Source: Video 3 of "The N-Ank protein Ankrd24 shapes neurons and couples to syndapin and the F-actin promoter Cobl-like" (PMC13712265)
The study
The authors ask what Ankrd24, whose function in neurons was unknown, does in developing nerve cells. They raise or lower its level in cultured rat primary hippocampal neurons and measure the dendrites.

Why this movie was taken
It is an example from the live recordings used to count dendritic protrusion starts in neurons overexpressing Ankrd24-GFP; a companion movie shows a control neuron expressing GFP alone. The single greyscale channel is Ankrd24-GFP fluorescence (brighter means more signal). One view shows a dendrite segment of about 20 µm. Each time point is a maximum intensity projection of a 3D spinning disc stack, taken every 10 s for about 6 min (36 time points, shown at 5 per second; the file holds more frames, so many are repeats or near-repeats). No clock is printed. Scale bar 2 µm. For a related recording, neurons were transfected at day 6 in culture and imaged 16 h later; this is probably the same here.

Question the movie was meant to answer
Do protrusions start along this dendrite during the recording, and if so, where, when and how many?

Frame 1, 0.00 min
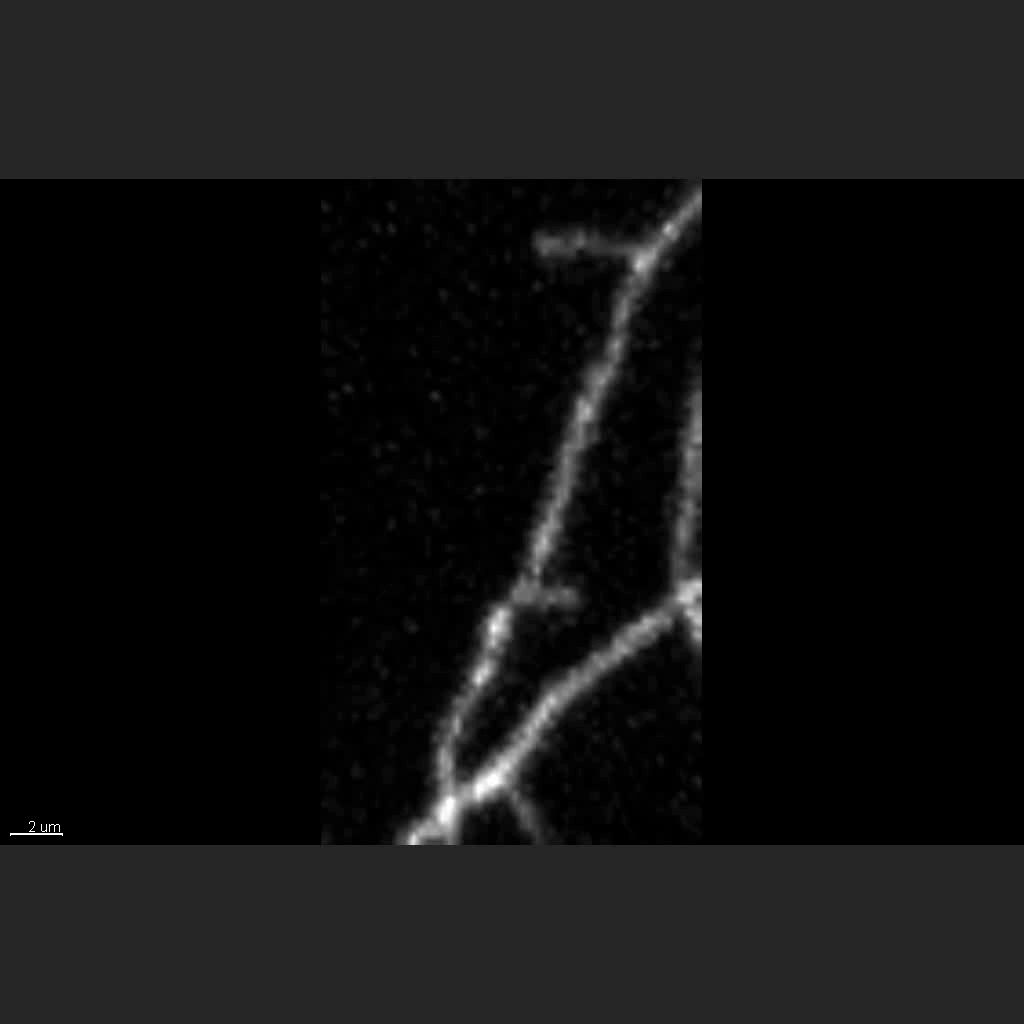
This is a stretch of young hippocampal dendrite, probably about a week in culture, at the stage when the neuron is still building its arbor. Dendrite shafts are supported by microtubules. In developing neurons generally, new side processes begin when actin assembles in a small membrane patch and pushes out a filopodium; most of these retract, while some are stabilised, and those invaded by microtubules can become branches. The neuron overexpresses Ankrd24-GFP, and the experiment asks whether raising this protein changes how often such protrusions start. The GFP signal reports where Ankrd24 is, not actin or microtubules, and local brightness also rises with process thickness.

Ankrd24-GFP fills the shafts fairly continuously and is strongest where two processes meet and along short stretches of the thin dendrite, which could be local enrichment or simply more volume. The long thin dendrite already carries two side protrusions: one about 4 µm long with a slightly swollen tip near its far end, and a stubby one about 2 µm long midway toward the junction. Another thin process leaves the thicker neighbour near the junction, and a faint one continues from the junction on the side opposite the thin dendrite until the field edge cuts it off. The thin dendrite may therefore cross the thicker one rather than branch from it. All of these processes started before recording, so they don't count as new initiations; the smooth shaft between the two side protrusions is the baseline for any that follow.

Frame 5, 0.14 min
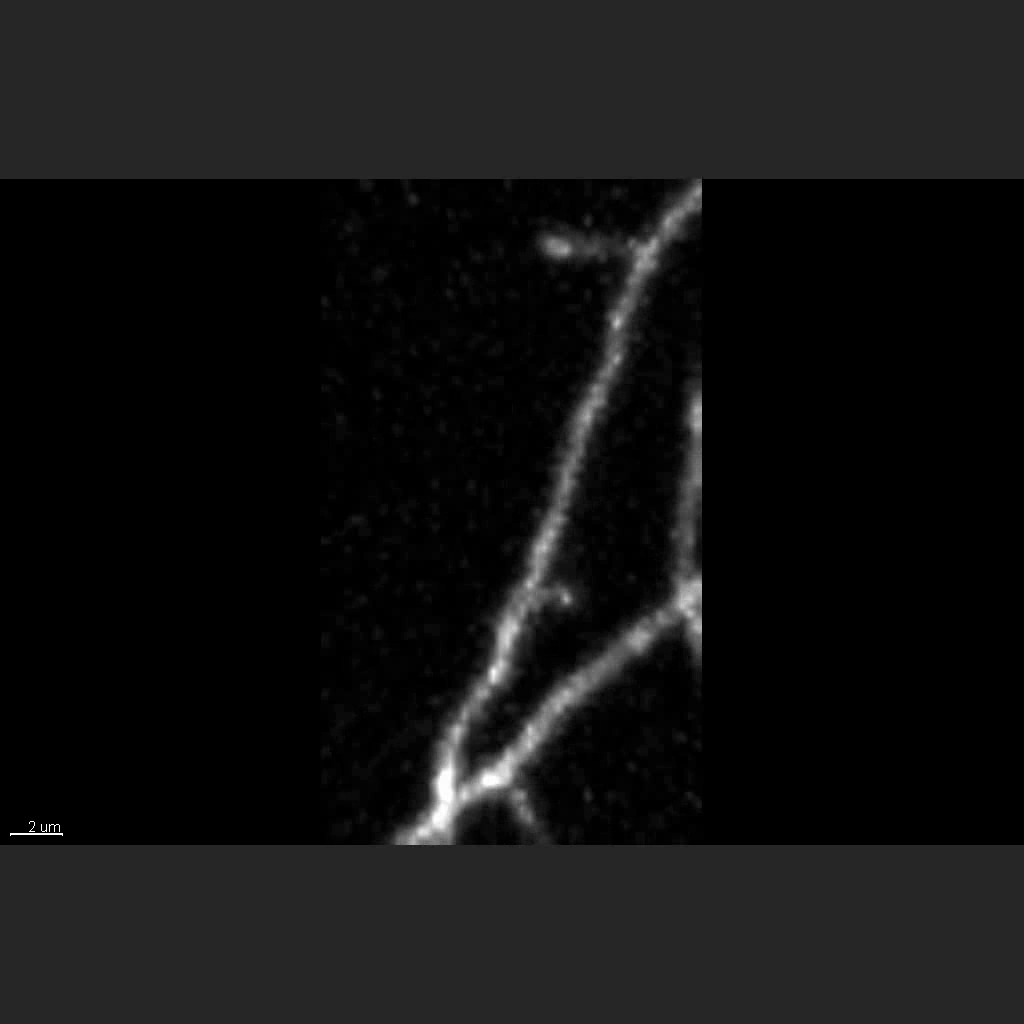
The dendrite is remodelling the protrusions it already has and has not started a new one in this short interval of two imaging steps (about 8 s by the label times, 20 s if the images really are 10 s apart). The stubby protrusion has slimmed and pulled in slightly, to about 1.5 µm, and now ends in a small bent tip. The longer one keeps nearly the same reach, but its Ankrd24-GFP is now concentrated in a rounded tip on a dimmer stalk.

Changes this quick fit filopodium-like processes, whose actin in other neurons is added at the tip and drawn backward within seconds, so the balance between the two sets length and bending. That is an inference, as actin is unlabelled. The brighter tip could mean Ankrd24 gathering there, or cytoplasm swelling the tip as the stalk narrows; this single channel can't separate them.

Inside the thin dendrite, Ankrd24-GFP brightens strongly over the first micrometre or so from the junction, as if material were entering the shaft there. A tiny bulge on the shaft, between the stubby protrusion and the junction, did not grow out, so it does not count as a start.

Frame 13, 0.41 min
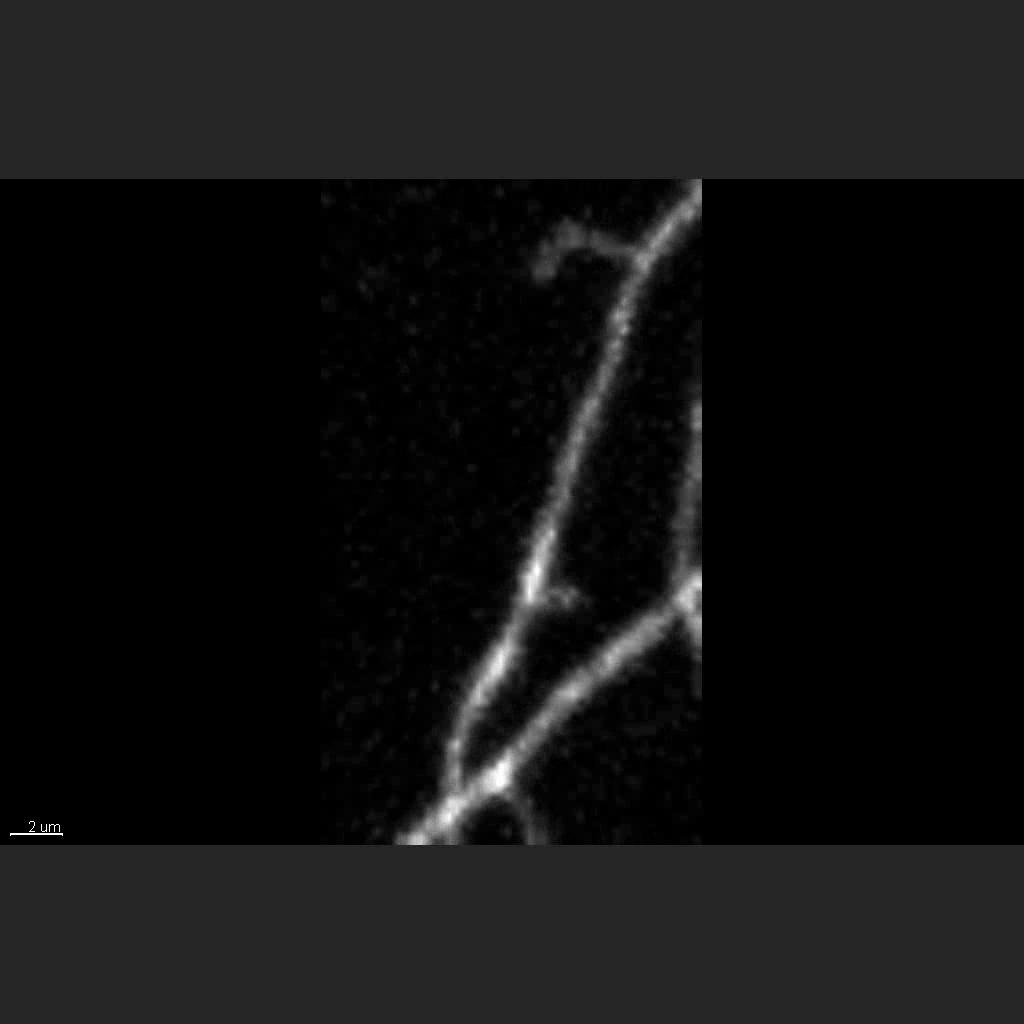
The dendrite is still reshaping existing protrusions and has not started a new one. The longer protrusion has extended from about 4 µm to about 4.5 µm by growing a new segment that hooks sharply sideways. Its rounded bright tip has spread into a more even signal, so that Ankrd24-GFP concentration was transient. Tip-driven actin growth would explain this, with the bend perhaps set by uneven adhesion. The stubby protrusion broadens briefly, then regains nearly 2 µm.

Inside the thin dendrite, Ankrd24-rich material appears to move away from the junction in two separate patches. One, already about 5.5 µm out at the start, shifts roughly 2 µm to the base of the stubby protrusion by 0.41 min. The other lies within about 1.5 µm of the junction at 0.20 min; by 0.27 min that stretch is thin and dim and a bright patch sits about 4 µm out, where it then stays. If this is one packet, it moved about 3 µm in a single imaging step, 0.3 µm/s at 10 s per image and faster by the label times. That pace suits microtubule-based cargo pushing cytoplasm along, and exceeds typical neuronal actin waves. So some of the junction's brightness was mobile material, possibly just extra volume; its arrival has not yet visibly triggered a protrusion.

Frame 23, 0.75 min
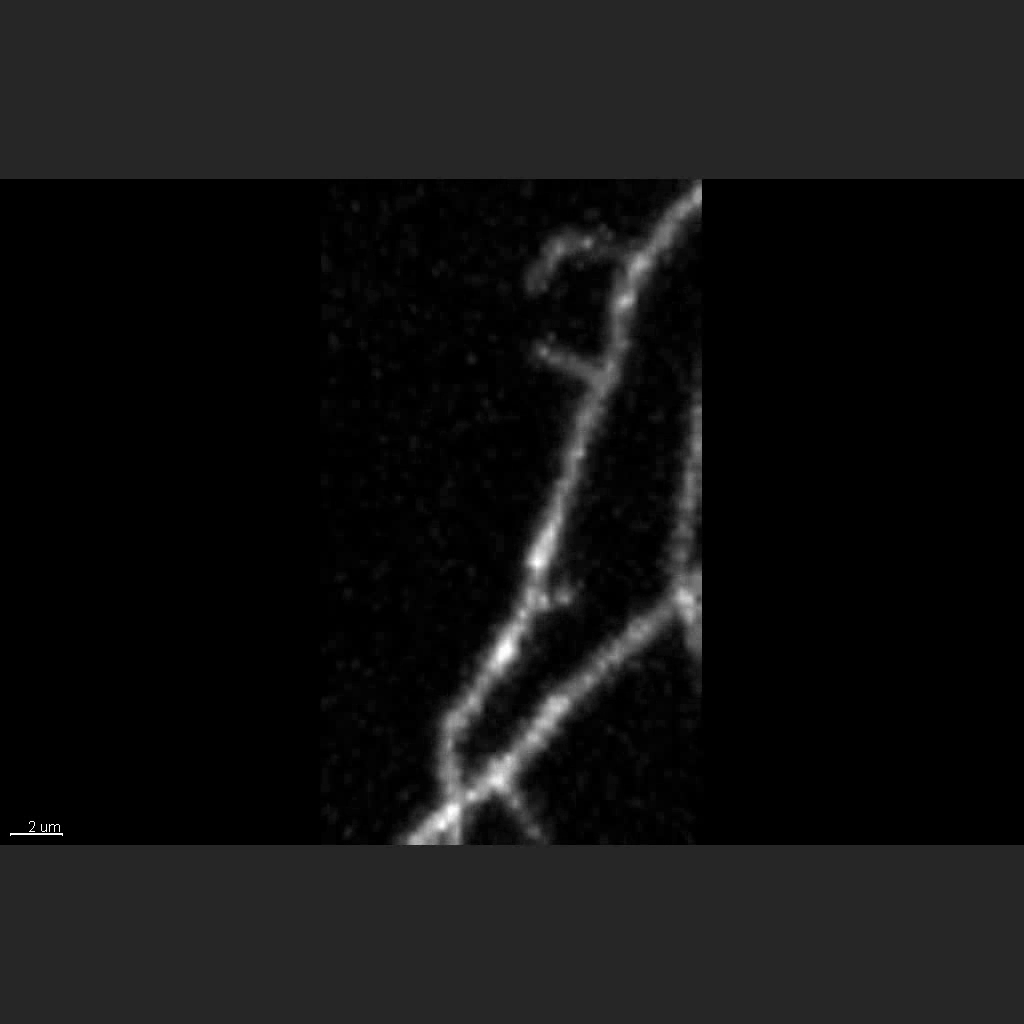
The dendrite has now started its first new protrusion. It grows from shaft that was smooth at baseline, about 5 µm from the base of the longer protrusion and on the same side. A small nub appears near 0.65 min and by 0.75 min it is a thin, nearly straight process almost 3 µm long. Most of that length appears in a single imaging step, at least 0.15 µm/s even at 10 s per image, so the growth rate is only approximate. Such rapid outgrowth fits filopodium initiation, probably by actin assembly pushing out the membrane; microtubule entry is not needed to explain it.

Ankrd24-GFP rises at the site just before the nub is distinct, reaching about 1.7 times the neighbouring shaft at 0.61 min, then falls back as the process lengthens. In similar neurons the actin-nucleation factor Cobl-like and its partner syndapin I also gather at such sites up to a minute before outgrowth and then fade [PMC8282341]. Ankrd24 could gather there in the same way, or cytoplasm could bulge locally before moving outward. The earlier patches do not clearly lead here: they remain around the stubby protrusion, about 6 µm away, so nothing shows that their arrival triggered this start.

The longer protrusion keeps its hook, now more rounded, with a dimmer stalk, while the stubby one flickers in shape without net growth. The count of new starts is one.

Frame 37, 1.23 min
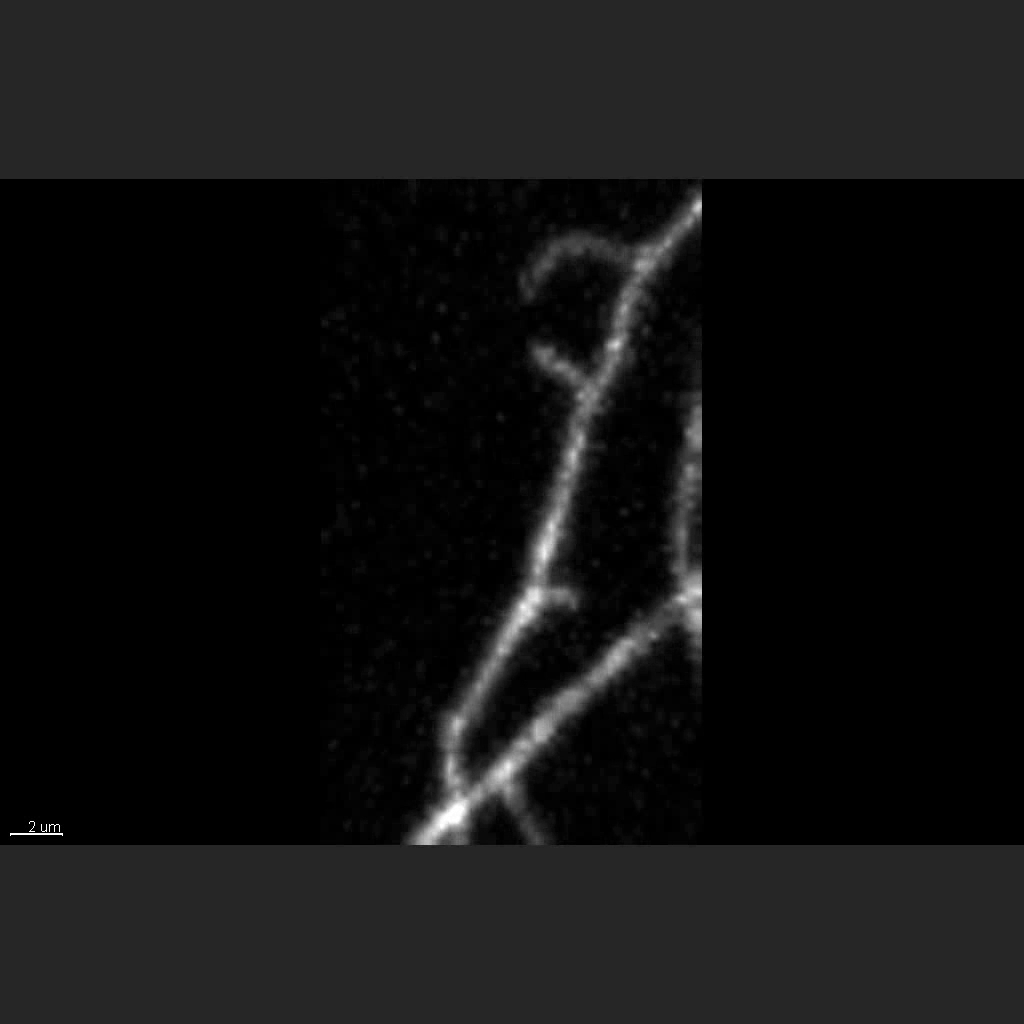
The young protrusion grows, touches or crosses its older neighbour, then shortens again. Its tip elongates until, by about 0.92-0.99 min, it meets the tip of the hooked protrusion and the two close a loop. By 1.06 min they have parted, and by 1.23 min the new one is back to about 2.6 µm, thicker and blunter, while the hook persists as a smooth arc. The clean separation argues against fusion. Contact-triggered retraction, as in dendritic self-avoidance elsewhere, is possible, but ordinary filopodial turnover would look the same, and a projection cannot prove that the tips touched. The shaft now kinks slightly toward the new base, perhaps from tension.

Along the shaft, the Ankrd24-rich patch on the junction side of the stubby protrusion shifts about 2 µm toward that base and blends with signal there, consistent with mobile material. The stubby protrusion still gains no net length, so this local Ankrd24 alone does not drive outgrowth here. No further protrusion starts; the count remains one.

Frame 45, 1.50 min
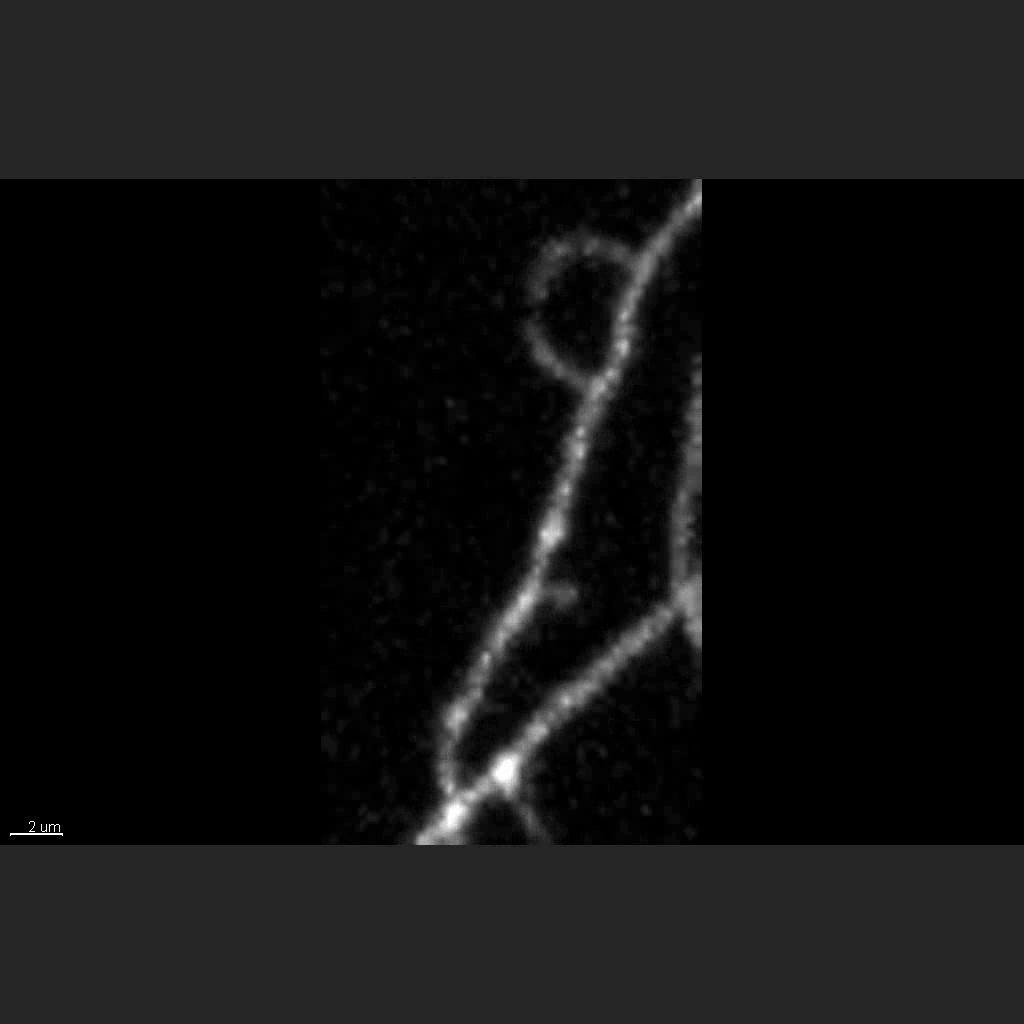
The dendrite is sending its young protrusion out again. After staying near its shortened length, it extends late in the interval from about 2.6 to 3.5 µm and curves toward the hooked neighbour until the loop is almost closed. If the tips touched earlier, they did not set off lasting avoidance, so this looks more like ordinary filopodial cycling, probably through shifts between actin assembly and retrograde flow.

Ankrd24-GFP concentrates again where the existing thin process leaves the thicker dendrite. A bright spot was there at the start of the recording and had dimmed from about 0.6 min; it recovers by 1.33 min and persists. Refilling of a favoured site, by arriving cargo or local swelling, is more likely than a new process rising toward the viewer. On the thin dendrite, the signal just beyond the stubby protrusion compacts into a bead about 2 µm past its base, while the patch on the junction side stays but is weaker.

The stubby protrusion gains no length and its stalk dims, leaving a rounded tip. Neither bright spot has grown into a protrusion, so the count remains one.

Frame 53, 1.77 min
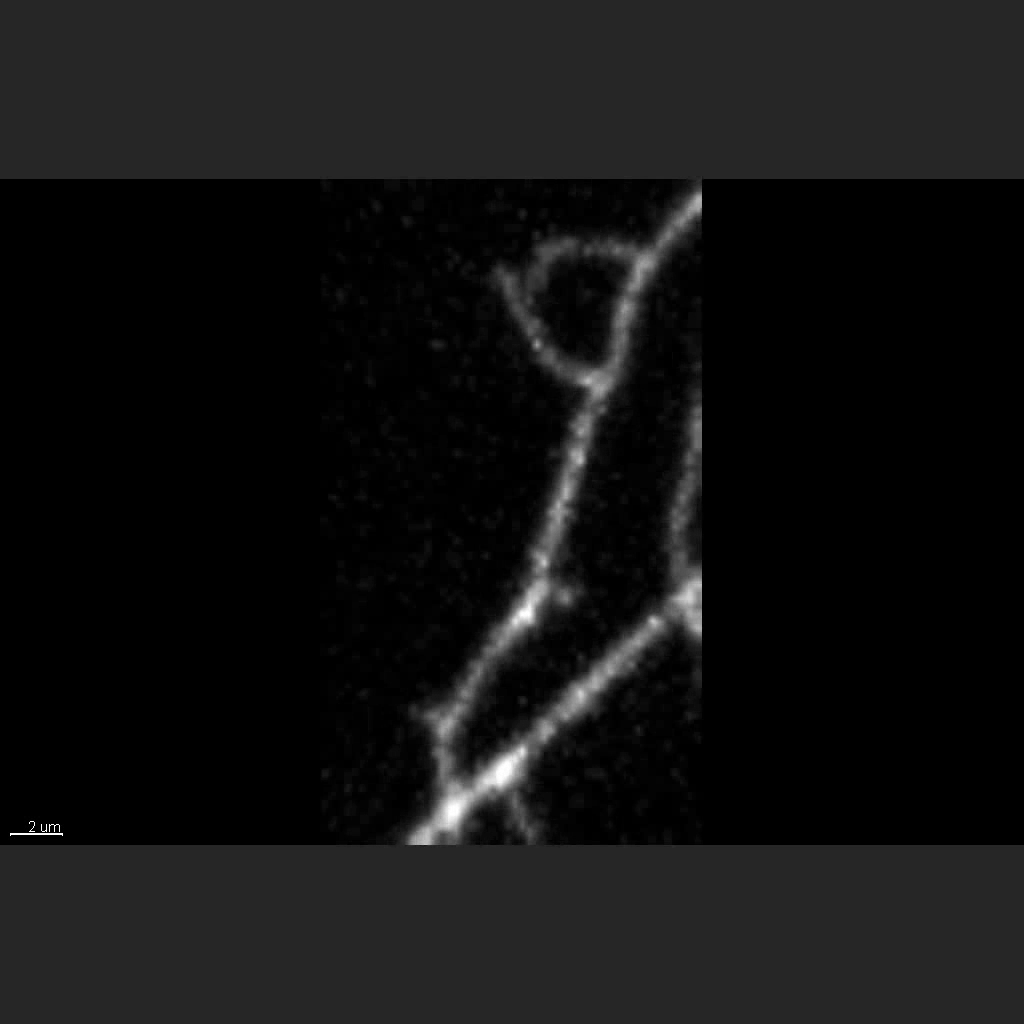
The dendrite drives its first new protrusion to its greatest length so far and may be starting a second one. The young protrusion lengthens from about 3.5 to nearly 6 µm, most of it by 1.74 min, and its tip passes beyond the hooked neighbour's tip instead of retracting. This further weakens contact-triggered repulsion. Net growth is about 0.06 µm/s if images are 10 s apart and about 0.15 µm/s by the label times; either fits actin-driven filopodial extension. The shaft keeps its slight kink at the base, which may mean the process pulls on it, although the kink does not sharpen as the process grows.

Nearer the junction, Ankrd24-GFP rises where the shaft bends, to nearly twice the neighbouring shaft by about 1.57 min, and by 1.77 min a faint nub of about 1 µm projects from it, on the same side as the two long protrusions. As at the first start, Ankrd24 may have gathered there first, or local volume rose. The nub must persist or grow to count: one confirmed start, one candidate.

The bead beyond the stubby protrusion has gone, while the patch on the junction side of its base remains and strengthens. The bead dispersed or left, and nothing shows that it came back toward the junction. The stubby protrusion still gains no length.

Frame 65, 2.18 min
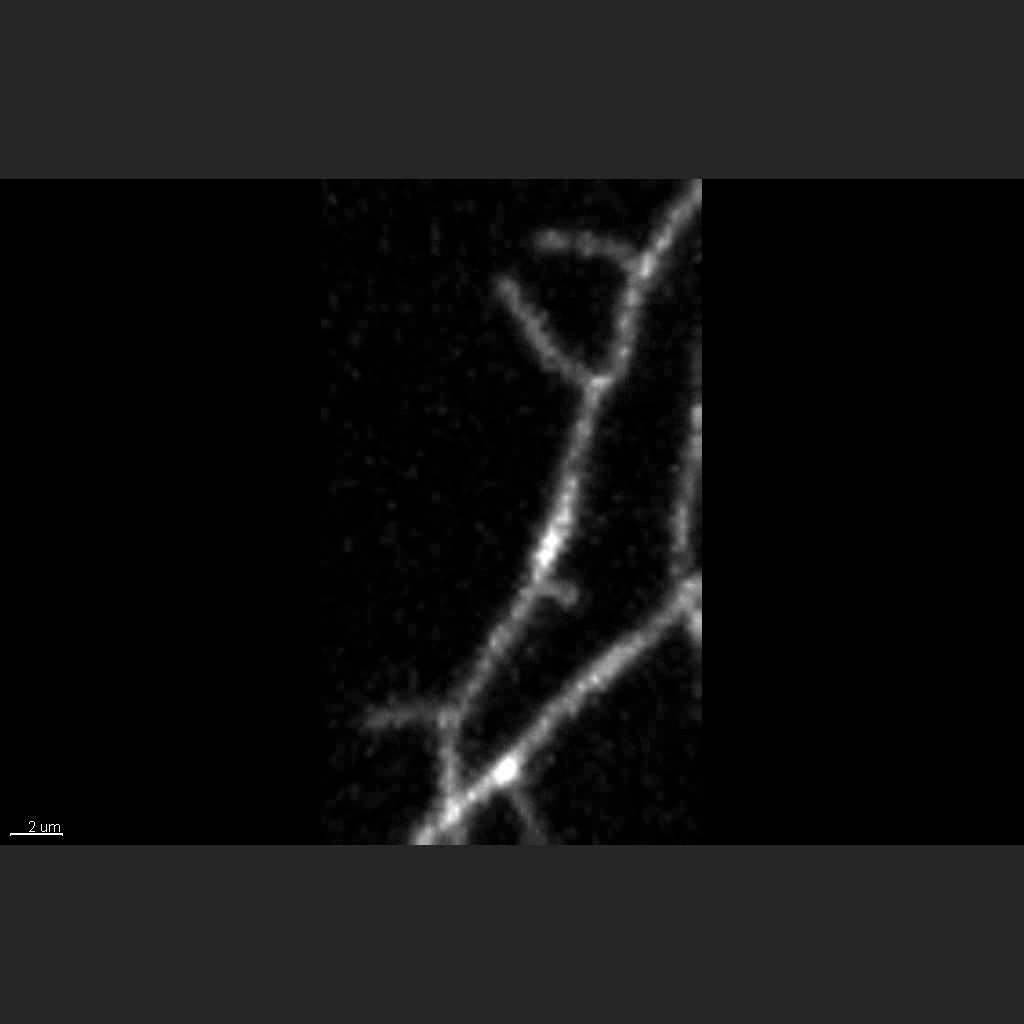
The dendrite has now made its second new protrusion: the candidate nub at the shaft bend near the junction has grown out. It lengthens from under 1 µm to about 2 µm by 1.91 min, then more slowly to about 3 µm, nearly straight. Fast outgrowth followed by slowing fits actin-driven filopodial extension. Its Ankrd24-GFP stays dimmer than the shaft, and its base does not brighten further, so continued growth needs no conspicuous local build-up. The count is two.

Meanwhile the longer baseline protrusion loses its hook. The bent end withdraws around 2.05 min, leaving a straighter process just under 4 µm long. The first new protrusion shortens only slightly and straightens. Withdrawal after the tips lay close could reflect contact, but retraction of one partner alone also fits independent turnover.

The Ankrd24-rich patch abruptly shifts from the junction side of the stubby protrusion's base to about 2 µm beyond it by 2.18 min, supporting mobile material; the stubby protrusion still does not lengthen. The compact spot on the thicker dendrite persists.

